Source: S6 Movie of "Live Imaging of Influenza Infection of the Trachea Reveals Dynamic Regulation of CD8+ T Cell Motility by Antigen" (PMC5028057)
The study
The authors film virus-specific CD8+ T cells by intravital multiphoton microscopy in the surgically exposed, cannulated trachea of anaesthetised, ventilated and warmed mice, on different days after influenza infection, and measure how the cells move.

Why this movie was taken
It is the day 10 example in a series of one movie per day. GFP+ OT-I CD8+ T cells (green), which recognise the OVA peptide SIINFEKL, were transferred into C57BL/6 mice before intranasal infection with X31-OVA-I influenza carrying that peptide. White/grey is, according to the companion movies, second harmonic signal from the outer collagen sheath of the trachea. It is a single panel, an extended-focus view from inside the trachea peering through, drawn in a gridded 3D box. No treatment is mentioned. The file has 117 frames, about 22 distinct; frame interval and scale are not given, and labels at the bottom edge are cut off.

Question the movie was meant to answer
How do the CD8+ T cells in the infected trachea move on day 10, in speed, path and distance covered?

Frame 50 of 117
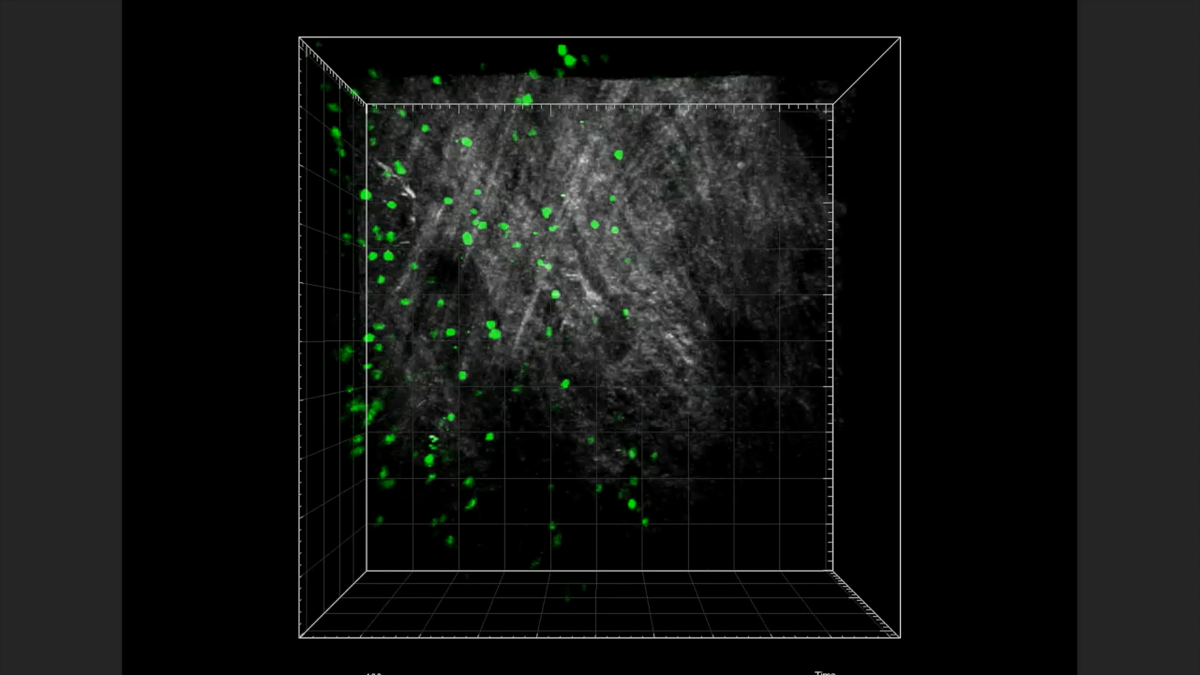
The trachea is a tube of epithelium, influenza's target tissue, backed by connective tissue and an outer collagen sheath. In other studies, naive CD8+ T cells meet viral peptide in draining lymph nodes, multiply, and enter the airway wall as effectors about a week after infection. There, OT-I cells recognise SIINFEKL on the MHC class I molecule H-2Kb and kill the cells presenting it. Antigen contact usually slows T cells, while its loss frees them to crawl and search. X31 is usually largely cleared from mouse airways by day 10, so the movie asks whether the cells are still held in place or patrolling, though virus itself is not labelled here.

At this point the wall is well populated: many dozens of separate GFP+ OT-I cells lie in front of the fibrous collagen second-harmonic signal, so the transferred cells or their progeny have reached and remain in the tissue. They are unevenly spread, crowded along one flank and scarce over the other even where collagen is visible, perhaps reflecting patchy past infection or entry sites. Most look compact and rounded, a few are elongated, and some touch, which could be contact, division or overlap in depth. Rounding hints at slow movement, but one frame cannot establish speed or path.

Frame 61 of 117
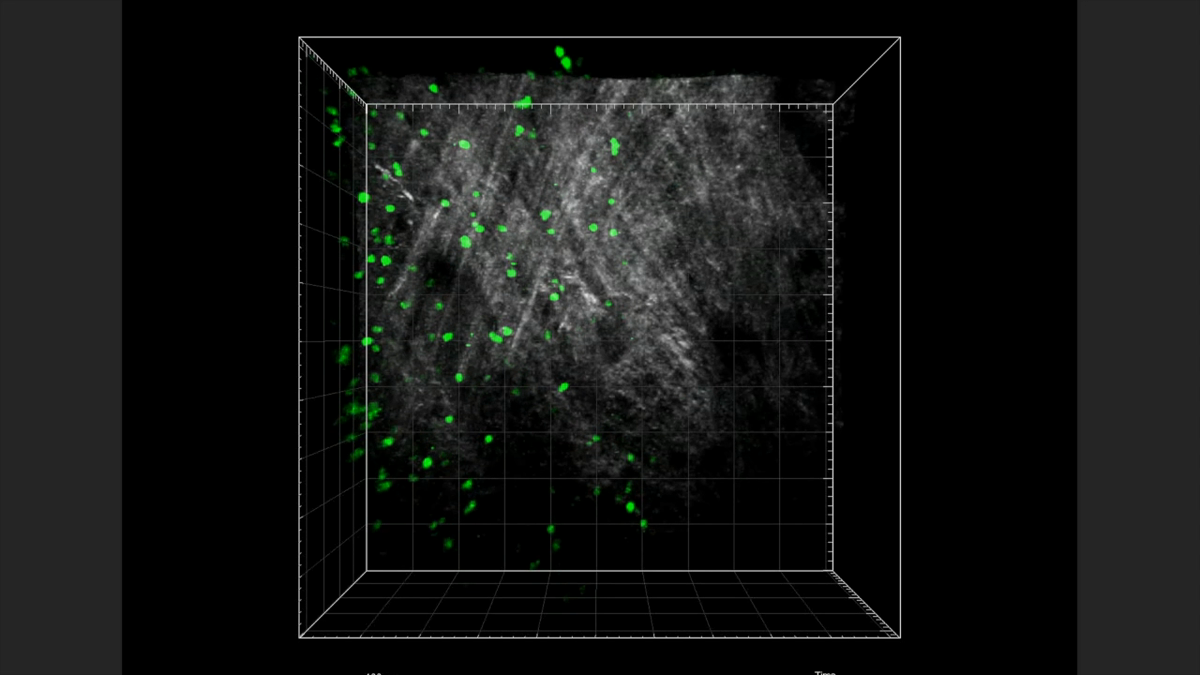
The OT-I population is behaving in two ways: most cells hold their position while a minority crawl. Rounded cells across the wall keep nearly the same spacing to neighbours and collagen fibres, apart from a slight drift shared with the tissue, which supports the earlier hint of slow movement.

Against that fixed background, a cell over the central collagen stretches and travels about two to three cell diameters. Another, farther toward the sparse flank, shifts about two diameters. In a touching pair, one cell pulls away while its partner elongates and becomes two-lobed, from overlap or possibly division. A cell near the upper edge lengthens but barely advances.

Elongation fits actin-driven polarisation, with a front and a trailing rear. The stationary cells may be held by residual antigen or by adhesion to epithelium or matrix, or simply pausing; no label separates these. Without a frame interval, I can compare displacements but not state speeds.

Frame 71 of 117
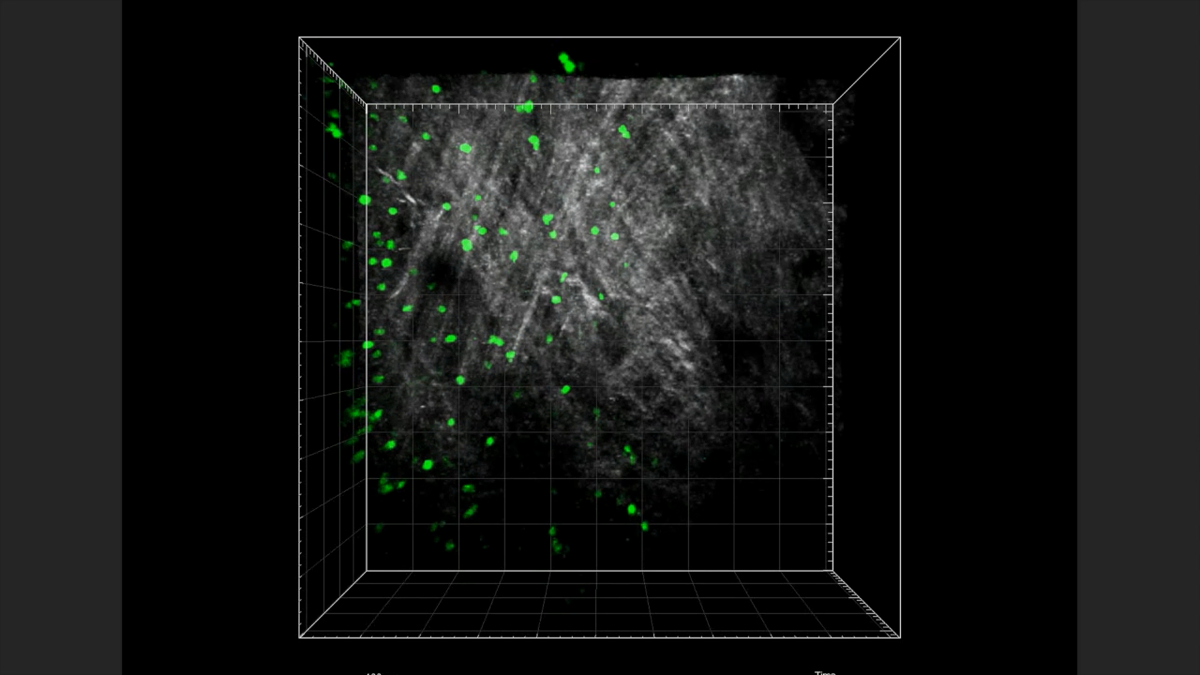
The OT-I population remains mostly confined, with migration limited to a minority of cells that turn and pause. Most rounded cells keep their spacing to neighbours and collagen, moving only with the shared tissue drift.

Among the migrants, a cell over the upper collagen crawls about two diameters, quickly at first, then slows while staying elongated. A neighbour toward the sparse flank travels a similar distance in another direction and gains pace late. The differing headings argue against a common chemoattractant gradient or tissue flow. The cell leaving the touching pair first moves sideways, then turns and advances beside a bright collagen fibre; contact guidance is possible, but the projection could superimpose cell and fibre from different depths. Its two-lobed partner stays joined, so division remains unconfirmed.

Near the crowded flank, an elongated cell becomes compact with little net advance, probably by retracting its rear or pausing. This fits intermittent searching among held cells, although residual antigen and adhesion remain indistinguishable.

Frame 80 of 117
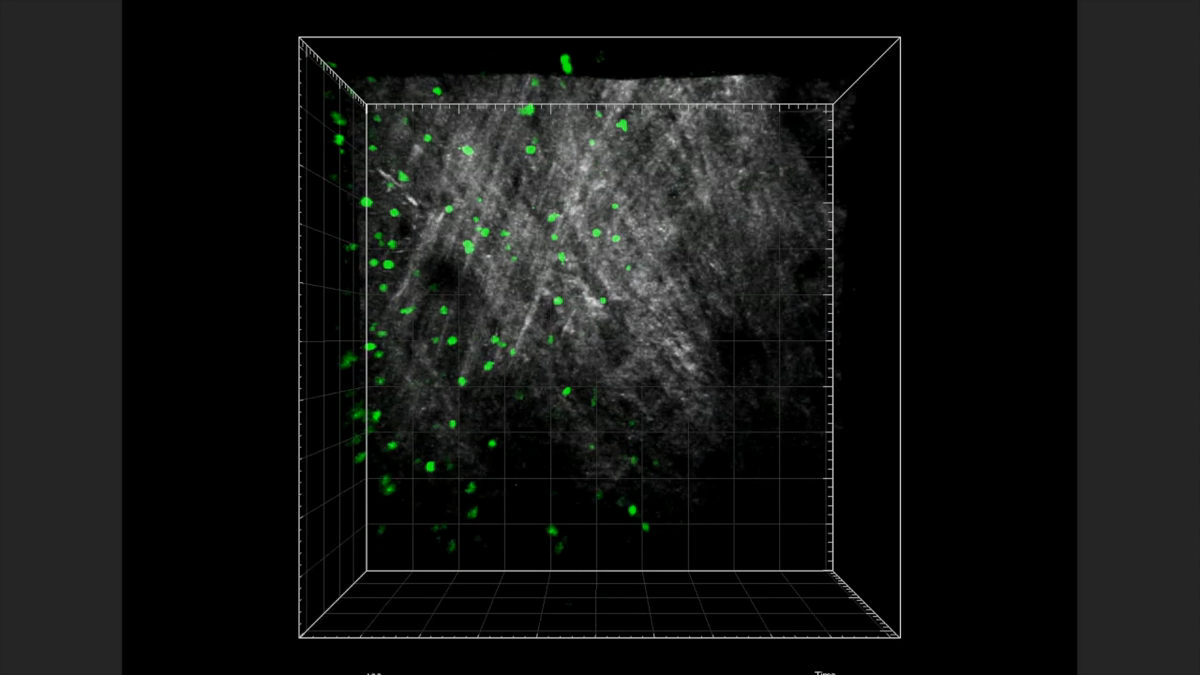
The OT-I population is still a mostly arrested crowd with a few crawling cells. The active cells trade roles rather than migrate together. The cell that followed the bright collagen fibre leaves its end and crosses about three diameters toward the crowded flank, so any guidance by that fibre was brief. Meanwhile, a cell near the fibre's other end moves about two and a half diameters away in roughly the opposite direction, mainly later in the interval. A smaller cell over the upper collagen advances about three diameters. These differing paths still favour individual searching over a shared gradient.

Nearby, an elongated cell rounds up after about one diameter, probably as its polarised front collapses. One near the upper edge stretches, then becomes lobed with little advance, fitting local probing. The two-lobed partner resolves into smaller bodies, but cell separation, division and fragmentation cannot be distinguished.

Two cells, one central and one lower, fade sharply while neighbours stay bright, probably by leaving the imaged depth, although death is possible.

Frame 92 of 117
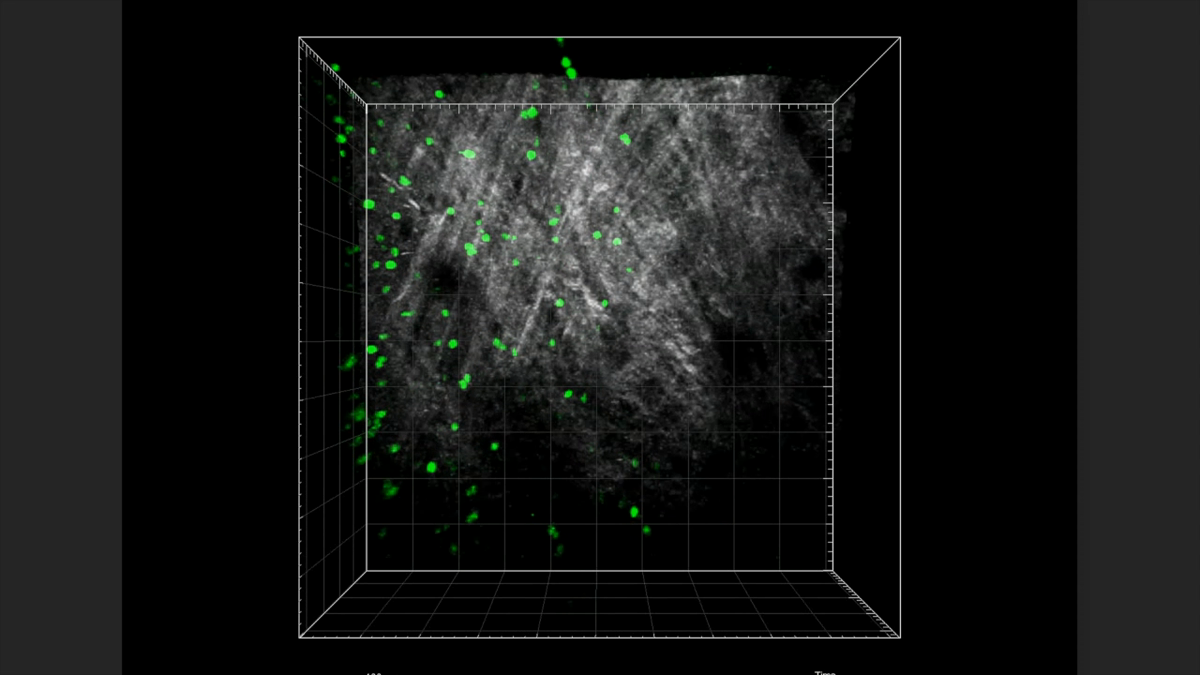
The OT-I cells keep to their stop-and-go pattern, but one now makes the longest straight run since these notes began. It is the cell that had moved away from the bright fibre's end, and it crawls about five diameters farther on much the same heading, slowly at first and then with a burst midway. It passes one stationary cell and slows beside another, so nearby arrested cells do not stop it everywhere. That fits individual differences in activation or adhesion better than a uniform physical barrier.

The former fibre-follower, heading for the crowded flank, advances nearly three diameters, then slows and lodges against a stationary cell. Both may be meeting the same antigen-bearing target, though chance contact or depth overlap would look alike. Near the upper edge, the locally probing cell elongates, moves about one diameter and rounds again.

A dim cell crawls two to three diameters up to a lower static cell and brightens there. It was already visible as a separate cell when the brighter lower cell faded, so it does not settle that cell's fate; its own brightening probably reflects a change in depth.

Arrest does not mean inactivity. One static cell over the collagen holds out a thin process toward the crowded flank, probably sampling its surroundings. A large static body over the central collagen gains a waist and two similar lobes with little change in total area, so two overlapping cells may be sliding apart, or one may be dividing. Most other cells share only tissue drift.

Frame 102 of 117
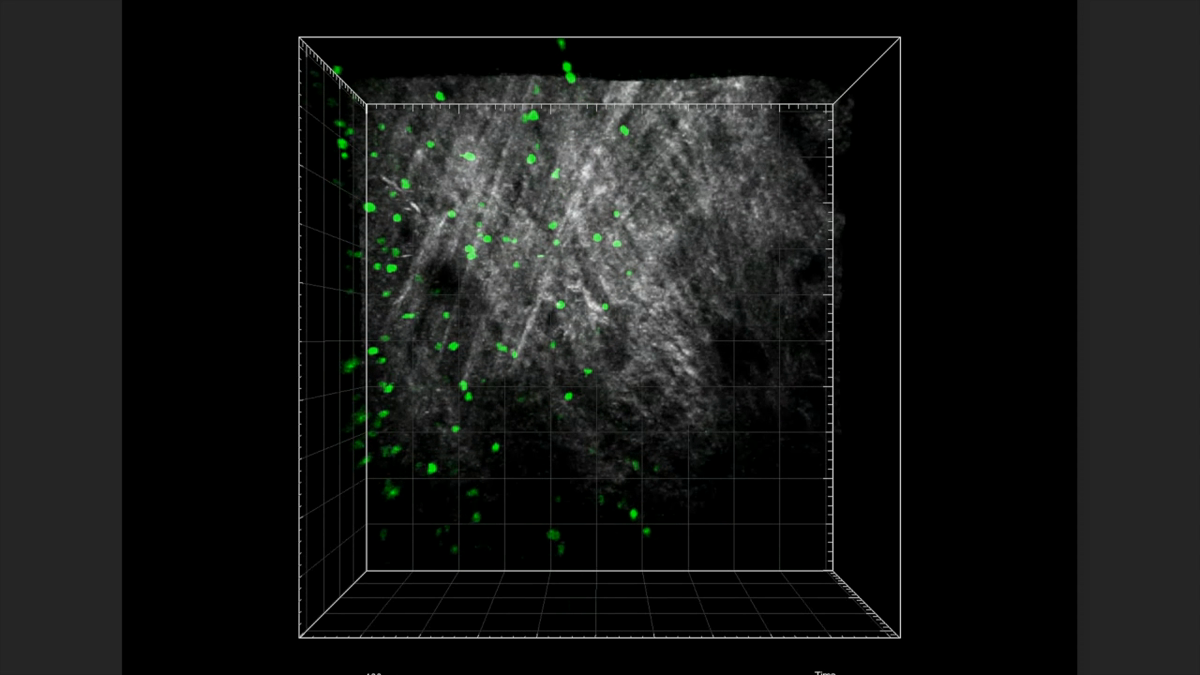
The OT-I population stays mostly arrested, but several crawling cells now leave neighbours they had been beside, so some meetings last only a few imaged time points. The long runner detaches from its stationary neighbour and crawls about four diameters toward the upper edge, fastest midway and nearly pausing at the end. The cell lodged near the crowded flank slips past its stationary partner early, emerges on the other side and moves slightly clear. This does not argue against a shared antigen-bearing target, because in retrovirus-infected mice cytotoxic T cells at peak activity made mostly short target contacts (PMC10371334); crossing at different depths also remains possible.

Farther out on that flank, another cell pulls away from a stationary neighbour and runs about three diameters along the flank until it touches a second, dimmer one. Searching cells therefore also work within the crowded region.

Beside the lower static cell, the once-dim cell first holds, then elongates and advances about three diameters toward the central collagen, brightening as it goes. Its directed crawling shows a live, polarised cell, so its earlier dimness probably came from depth rather than decline.

The upper-edge prober turns back over about one diameter, then stops, so it covers ground twice without net progress. Most other cells share only the tissue drift.

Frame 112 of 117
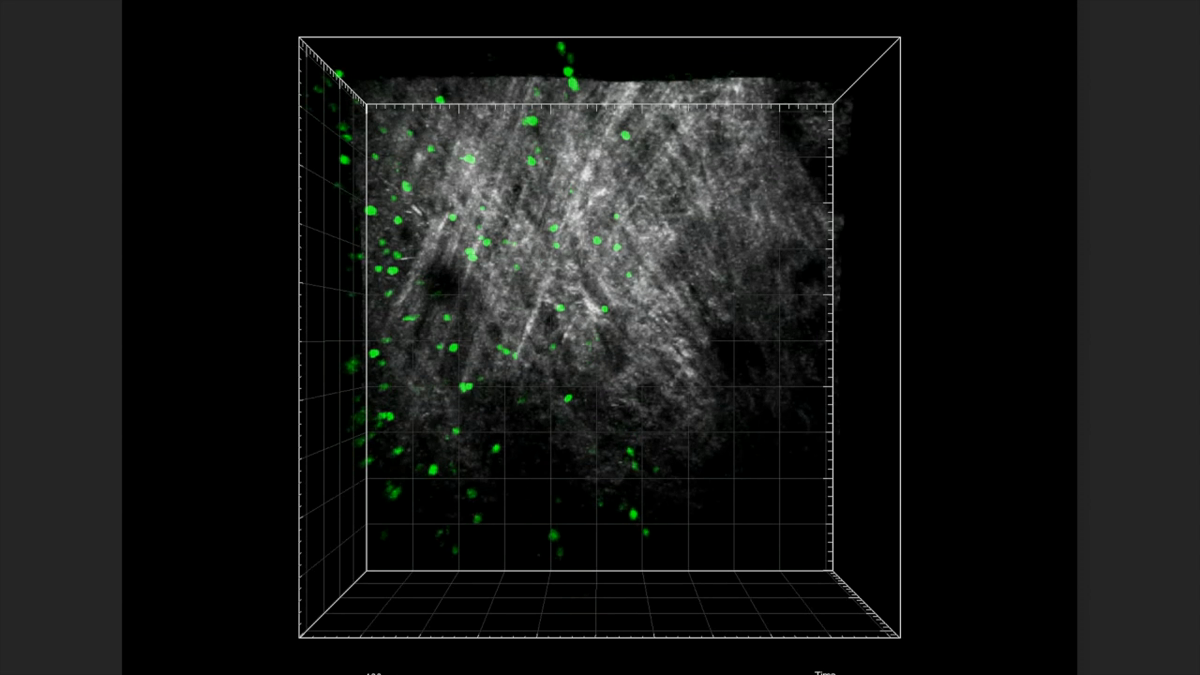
The OT-I population remains mostly arrested, but some encounters recur and last. The pair near the crowded flank, just separated, closes up again early and stays side by side, so its parting was not final. Farther out on that flank, the cell that had been running along it continues about three more diameters, passes the dimmer stationary cell and settles beside another. Residual antigen, a shared adhesive niche or chance could explain both stops.

The long runner reverses heading, drifts back only about two diameters while narrowing, then nearly disappears. Turning after a straight run fits individual searching. The once-dim cell continues about two diameters toward the central collagen, stretches, and also nearly vanishes at the end. Both were polarised just beforehand, making departure in depth likelier than death. Several small static cells dim and a lower cell brightens at the same moment, so a slight shift in imaged depth may contribute. Elsewhere cells share only tissue drift.

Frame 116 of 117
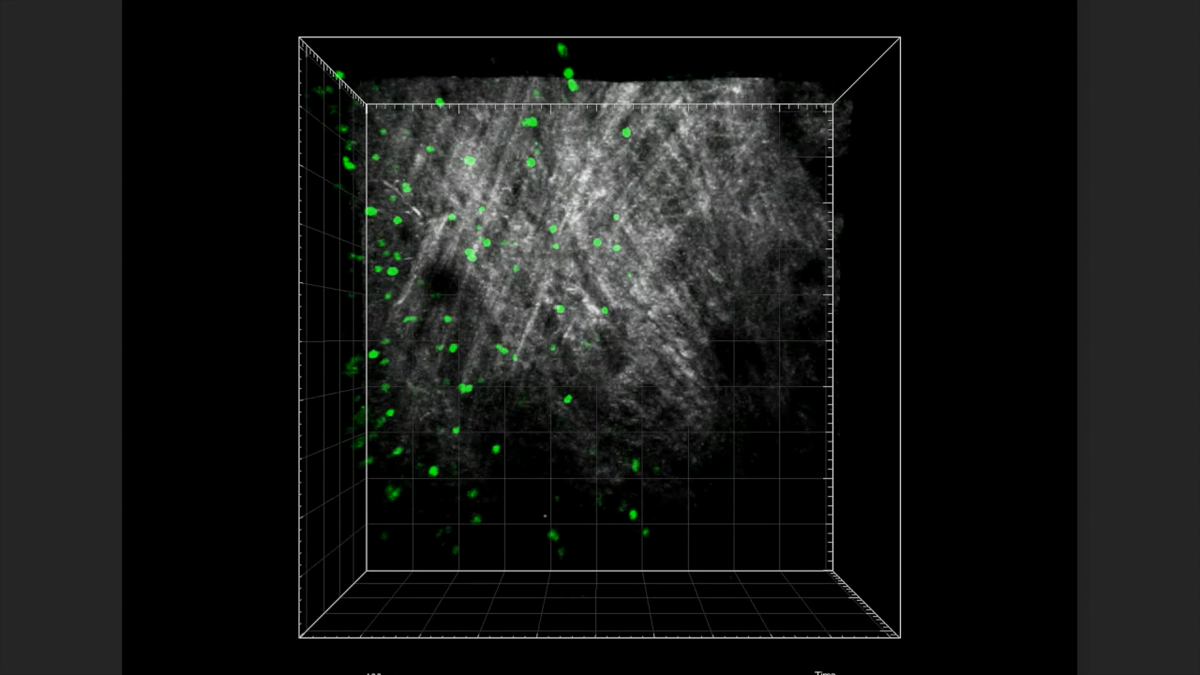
The OT-I population ends as it began, mostly arrested, with no new long run in this short final interval. The rounded cells over the central collagen, including one still touching its partner, keep their spacing, so their hold outlasts the individual crawls seen earlier. The former fibre-follower and its stationary partner are also still side by side.

Small changes persist along the outer part of the crowded flank. Where the flank runner had settled beside a static cell, one compact body remains. It lies where the runner stopped, so the runner probably stays while its neighbour has slid behind or gone out of depth, although a swap cannot be excluded. Higher on that flank, a rounded body becomes elongated and lobed. Two touching cells lay there shortly before, so an overlapping pair coming apart in the view is likelier than one cell probing.

Two small static cells over the central collagen brighten again while nearby fibres change in sharpness, supporting a shift in imaged depth. The long runner and once-dim cell have not clearly returned, so their fate is open.

Overall, day 10 shows mixed behaviour: many confined cells and a few intermittent, turning searchers. Residual antigen and adhesion remain unresolved as causes of arrest.

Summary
In other studies, effector CD8+ T cells enter the influenza-infected airway after priming in lymph nodes, search by actin-driven crawling, and slow on antigen or adhesive ligands. Here, many GFP+ OT-I cells already occupy the tracheal wall at frame 50, crowded along one flank. From frame 50 to 116 most stay rounded and keep their spacing to neighbours and collagen, sharing a slow tissue drift of just under two cell diameters. Some arrested cells stay active: one holds out a thin process in most frames from 68 to 112.

A changing minority crawls on different headings. One follows a bright fibre, leaves its end by frame 80, lodges beside a stationary cell by 92, slips past it, and is back beside it from 106 to 116. Another runs nearly straight from about frame 58 to 102, covering about thirteen diameters in bursts, then turns back and nearly disappears by 112. A flank cell runs about six diameters between frames 92 and 112. A once-dim cell crawls throughout before also fading. Their polarised shapes and a probable shift in imaged depth favour departure in depth over death. The mixture persists at frame 116.

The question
The movie answers partly. Of 85 cells followed for most of the 20 imaged time points, about three quarters never moved more than one diameter from their start, beyond drift, and about one in eight moved more than two. This leans toward arrested cells, because fast cells are harder to follow. The migrants move intermittently, usually one to three diameters per interval, up to about five, with pauses and turns (frames 61 to 112). Headings differ between cells, fitting individual searching with little net progress for the population. In the companion day 8 movie, followed the same way, only about a third stayed within one diameter, so this day 10 example looks more arrested; one movie per day cannot establish a trend. Absolute speed is not readable here because the labels are cut off. If the day 8 interval (about 83 seconds) applied and a cell were about 10 µm wide, the long runner would average about 7 µm per minute. Projection hides movement in depth, and nothing shows whether residual antigen or adhesion holds the arrested cells.

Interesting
1. Arrested and crawling cells share the same small area (frames 80 to 102), so arrest may reflect each cell's state, perhaps early residency, rather than a barrier. I am confident of the mixture, unsure of the cause. Test: block H-2Kb–SIINFEKL recognition, or integrins such as CD49a and CD103, and see which cells resume crawling.

2. Cell pairs differ in how long they last: the long runner leaves its neighbour by frame 102, whereas the fibre-follower and its flank partner touch, part and are together again to frame 116. Lasting or repeated pairing could mark antigen-bearing targets or adhesive niches, but short contacts need not mean no target, since in retrovirus-infected mice cytotoxic T cells killed efficiently with mostly short contacts (PMC10371334). Confidence is low, because cells at different depths can overlap. Test: label infected or antigen-presenting cells and measure contacts in 3D, with calcium reporters.

3. Cells crowd one flank and are sparse over the other, even where collagen is visible. This could record past infection foci or entry sites. The pattern is clear within the field, though sampling depth may contribute; the cause is a guess. Test: map it against fate-marked infected epithelium and vessels.

